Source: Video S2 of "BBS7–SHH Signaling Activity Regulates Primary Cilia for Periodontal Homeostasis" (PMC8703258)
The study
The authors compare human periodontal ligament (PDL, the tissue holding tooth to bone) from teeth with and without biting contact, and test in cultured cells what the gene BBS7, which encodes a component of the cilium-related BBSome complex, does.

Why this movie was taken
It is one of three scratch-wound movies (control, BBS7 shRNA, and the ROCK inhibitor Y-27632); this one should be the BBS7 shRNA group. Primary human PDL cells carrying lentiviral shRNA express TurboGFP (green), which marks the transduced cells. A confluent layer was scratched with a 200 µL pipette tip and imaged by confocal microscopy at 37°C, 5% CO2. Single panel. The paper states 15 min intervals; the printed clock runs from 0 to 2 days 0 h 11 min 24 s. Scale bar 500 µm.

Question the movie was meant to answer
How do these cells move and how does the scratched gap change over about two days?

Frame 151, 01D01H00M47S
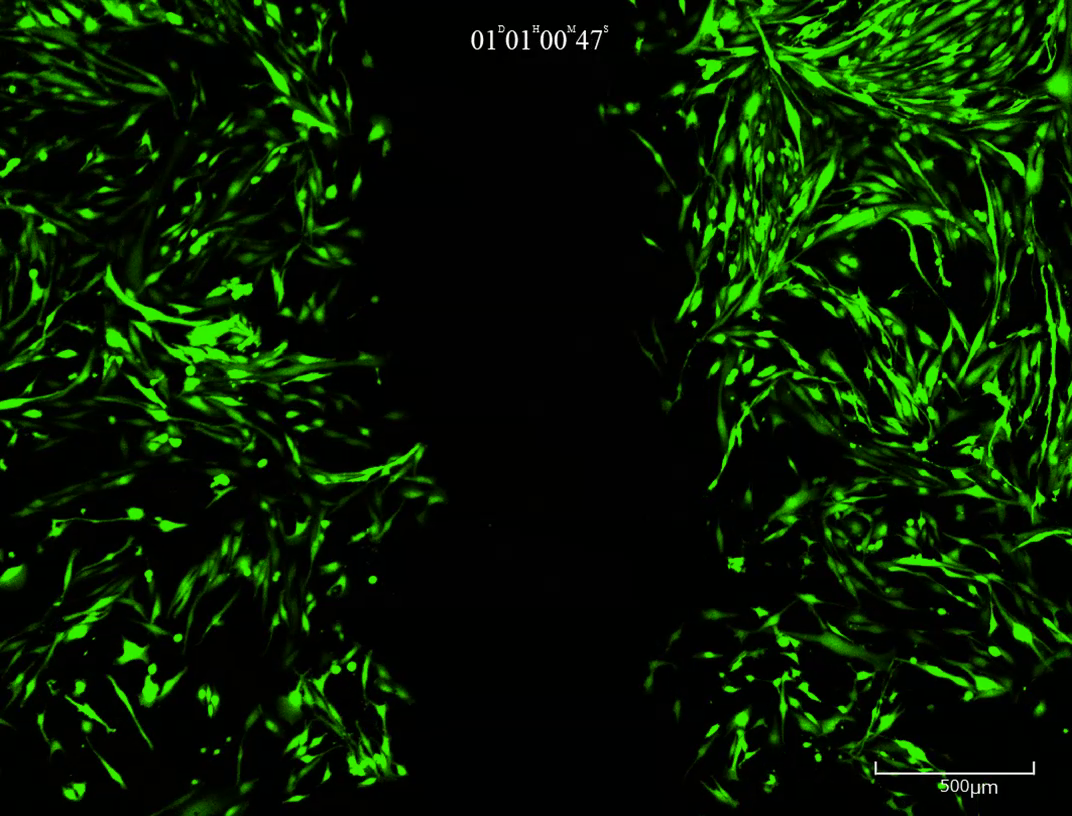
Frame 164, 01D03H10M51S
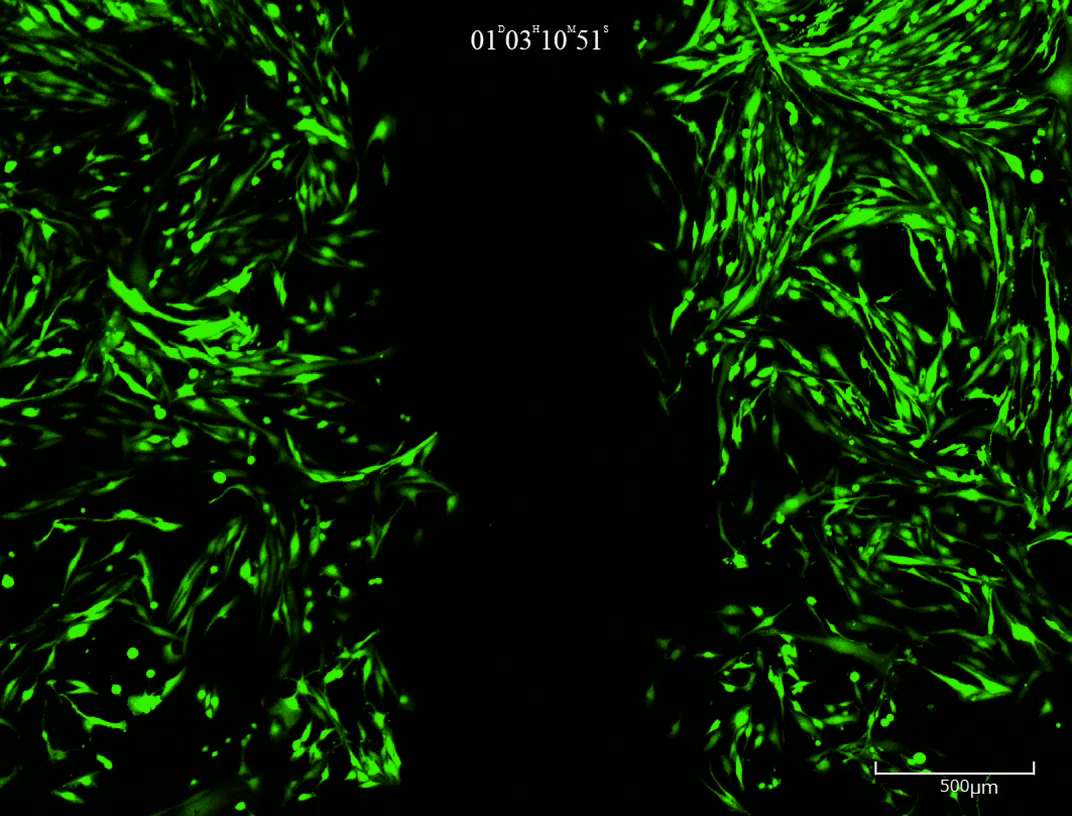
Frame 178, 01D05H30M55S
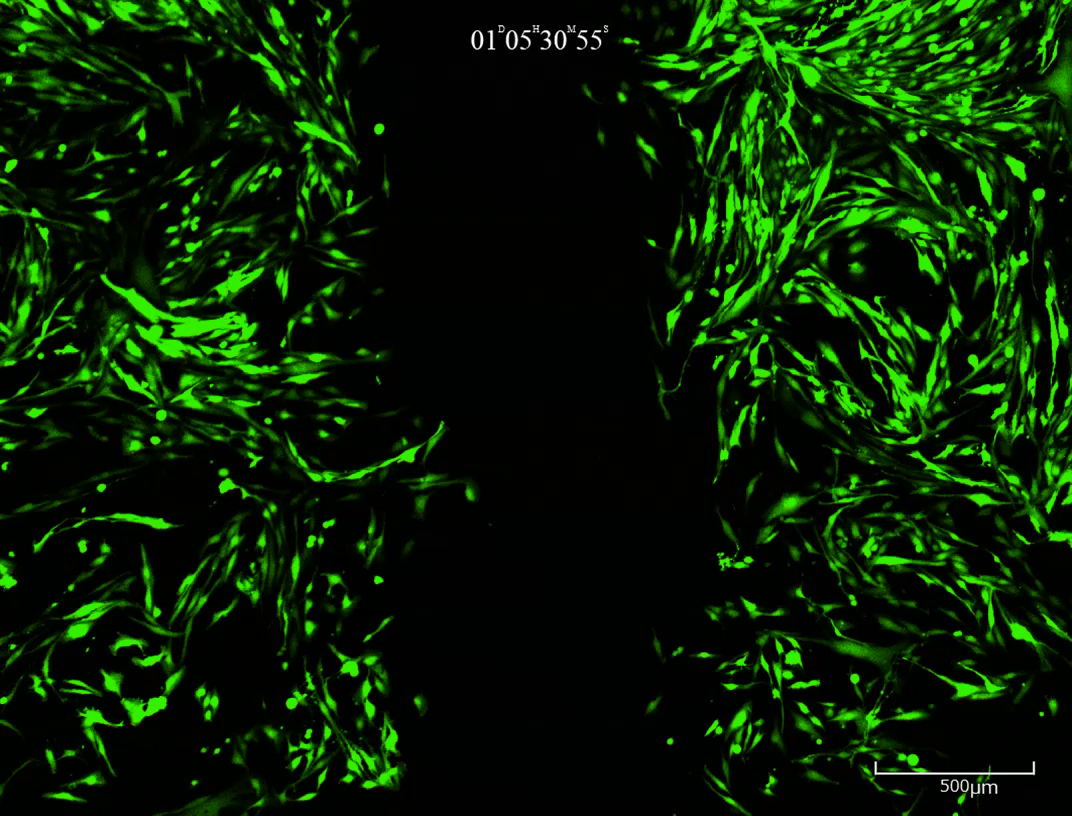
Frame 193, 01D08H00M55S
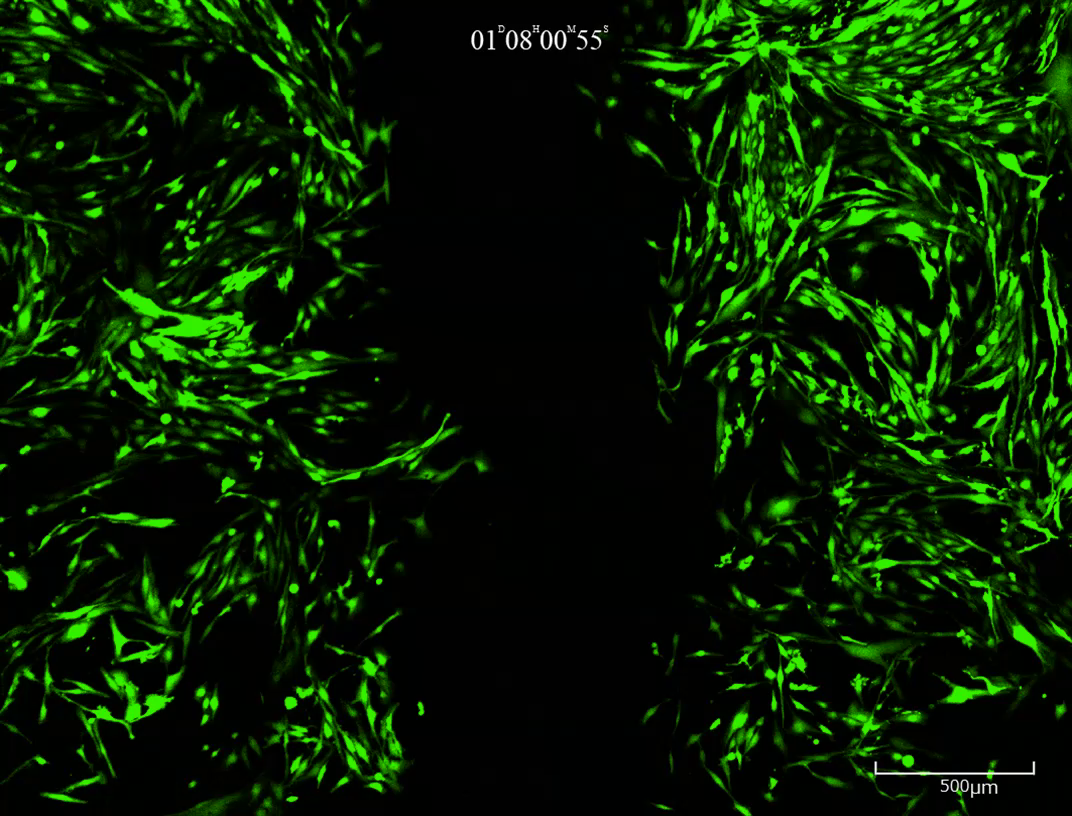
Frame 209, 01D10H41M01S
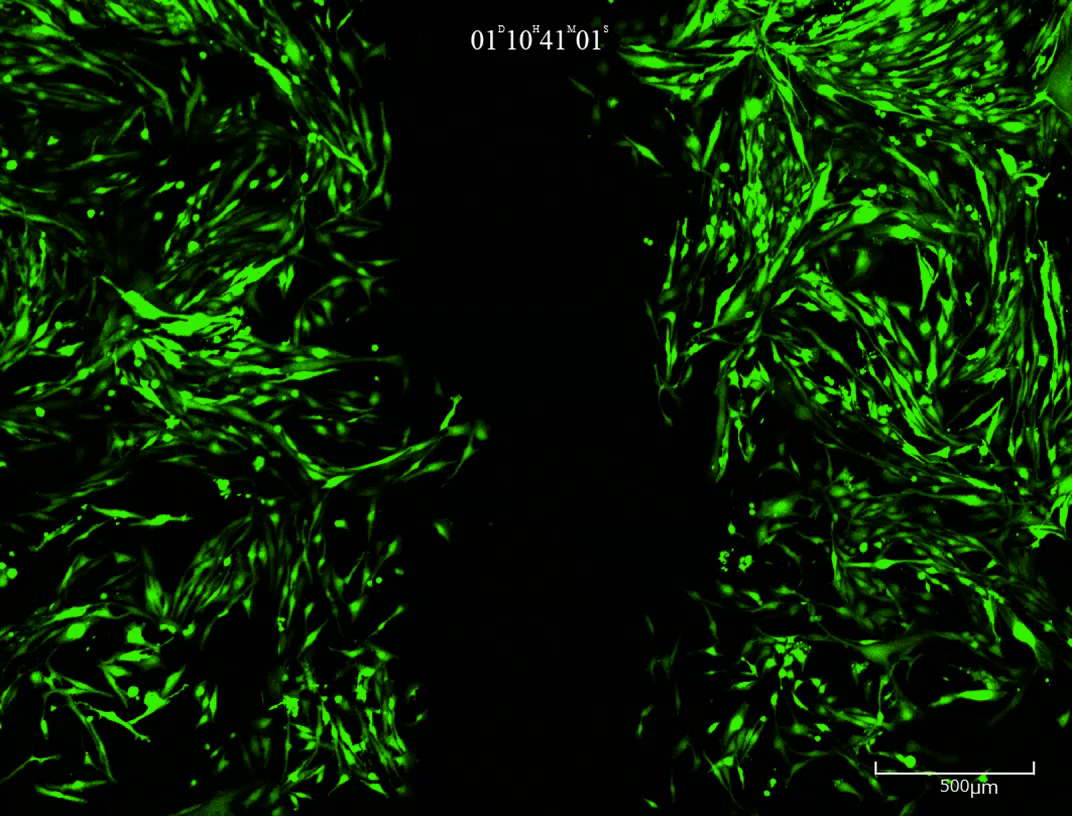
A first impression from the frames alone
Pioneers on both sides advance until about 30–32 h, then stall and lie along the wound. Seen: the finger tip gains roughly 100 µm or more between about 25 and 32 h, then only about 50 µm in the last 16 h, while its leaders turn to form a bar across the finger's axis. The dim scouts ahead of the upper swirl-side margin also sit at nearly the same distance from about 30 h to the end. Inference: this looks like a change of state or an invisible boundary rather than uniformly slow crawling. Candidates are a groove or stripped-matrix line left by the pipette tip (contact guidance along the scratch), unlabelled cells already lying there, exhausted medium or light damage, or a late loss of polarity linked to BBS7. The averaged closure rate hides this two-phase behaviour.

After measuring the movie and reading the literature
Leading cells stall locally, in control wounds too
The leading finger of ligament cells does stop at about 32 hours and spread along the wound, but the wound edge as a whole does not slow down, stops elsewhere come at quite different times, and front cells in the untreated control also stall and turn before the gap closes.

What cannot be tested comes first: there is one field per treatment, GFP only, and no view of the substrate, so the cause of any stall is untested.

The finger in this movie really stops. Its tip crosses about 150 µm between 24 and 32 h and about 40 µm in the remaining 16 h, with a break at 32.5 h. Its outermost cells swing sideways and form a bar that lengthens along the wound from about 145 to 550 µm. On the opposite margin one of two scout groups slows at about the same time; the other keeps entering the gap. Drift does not explain this.

It is not a change that takes over the wound. At most 9 of 22 half-bands show a fast-then-slow break, and only 2 of the 9 fall at 30-34.5 h; the others range from 10.5 to 29.5 h. Ten of 22 move faster after 32 h. Mean closure is 11.7 and then 11.3 µm/h, and 1 of 11 bands drops below half its earlier rate. Isolated gap cells keep similar speed and straightness and do not turn along the wound late.

The control answers the first reader's own test. Up to 8 of 22 half-bands stall before contact there, and up to 12 of 20 in Y-27632. In one control region a leader stops inward movement by about 29 h, lies along the wound and slides along it with more than 400 µm of gap open. Mean closure slows late in the control and Y-27632, not here, the opposite of a delayed BBS7 effect, although narrowing gaps may contribute.

The likely reading, an inference, is unsynchronised stop-and-turn of fibroblast leaders. A substrate cue remains possible: pipette scratches leave parallel grooves, PDL fibroblasts follow nanogrooves, several right-hand leaders share x 635-652, and Y-27632 gap cells become wound-parallel. Against it, stop points do not form one line and control gap cells do not align as a group. A late fall in bulk image change leaves general ageing of the culture open as a minor factor.

Figure 3F-H give 0, 24 and 48 h and summary values; Figure 3I already draws control tracks that move inward and then about 250 µm along the wound, and the text reports low persistence in shBBS7. Tangential movement of wound-edge fibroblasts is known in 3D tissue. What is left is a clear but local 2D example, of low interest.

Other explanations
1. Groove or stripped-matrix line, about 20%. Deciding tests, surface profiling, matrix stain or insert-made gap, cannot be run here.
For: pipette scratches leave grooves along the scratch (PMC6718675); PDL fibroblasts follow nanogrooves (PMC2995739); several right-hand leaders in 4 bands sit at x 635-652 for hours after arriving at different times; a control leader slides along x about 510; Y-27632 gap cells within 30 degrees of the axis rise from 0.33 to 0.64.
Against: stops in this movie lie at x 584-677 on the right and 388-486 on the left, not on one line; another right-hand group reaches about x 565; no late alignment here, and only 0.24-0.28 in the control as a whole. PMC6718675 judged grooves no impediment to closure. Y-27632 itself could alter shape.

2. Exhausted medium or light damage, about 7%.
For: 1 h bulk decorrelation falls late here (0.202 at 34 h, 0.123 at 46 h) and falls in both other movies; control gap-cell path speed falls from 18.6 to 9.4 µm/h. Crowding and brightness also change.
Against: no drop in mean closure here at 32 h, and 10 of 22 half-bands speed up.

3. Late BBS7-linked polarity loss, about 4%.
Against: control stalls too (up to 8 of 22); net/path does not change late. Net/path is somewhat lower here (0.62-0.70) than in the control (0.65-0.70), one field each. A rescue or second shRNA is needed and absent.

4. Unlabelled cells, about 4%: no direct sign; needs transmitted light.

5. Drift, focus or splice, under 1%.

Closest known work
Nearest: PMC4799373 (opened by passages): fibroblasts at a wound edge move tangentially, those away from it move inward. Same behaviour class; differs: 3T3 cells in suspended 3D collagen. What is left as new is only a 2D PDL example: one finger that stops and spreads, with control stalls alongside.
- PMC8703258 (source, opened by passages): same movie; slower, less persistent migration, and control tracks turning along y in Fig 3I. Differs: no timing of leaders.
- PMC2995739 (opened by passages): PDL fibroblasts align and migrate along nanogrooves. Differs: engineered surface, no wound.
- PMC6718675 (opened by passages): pipette grooves parallel to scratch, 40 to 160 nm variation, no impediment to closure. Differs: no leader stall.
- PMC3620528 (opened by passages): loss of ciliary inversin impairs directional migration of fibroblasts. Differs: 6 h overall defect, y-movement near zero.
- PMC10760762 (abstract only): leader cells follow aligned collagen.

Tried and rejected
- Movie-wide two-phase closure: rejected.
- Single stop time: rejected, 2 of 9 breaks at 30-34.5 h.
- Late turn of all gap cells: rejected. The structure-tensor version was noisy (0.10 at 32 h, 0.31 at 40 h, 0.21 at 48 h): it hints at a transient rise that the object count does not show.
- Single stop line: not supported.
- First stall count included closed control bands with negative tip gaps and its Y-27632 list was cut; replaced by a check, limited to gaps above 150 µm. Stall counts still include front jumps caused by cells leaving a band or by isolated gap cells (many max jumps above 90 px in all movies), so they are upper counts.
- The same measures detect the visible finger stall and the control slowdown.
- One field per treatment: no treatment statistics.

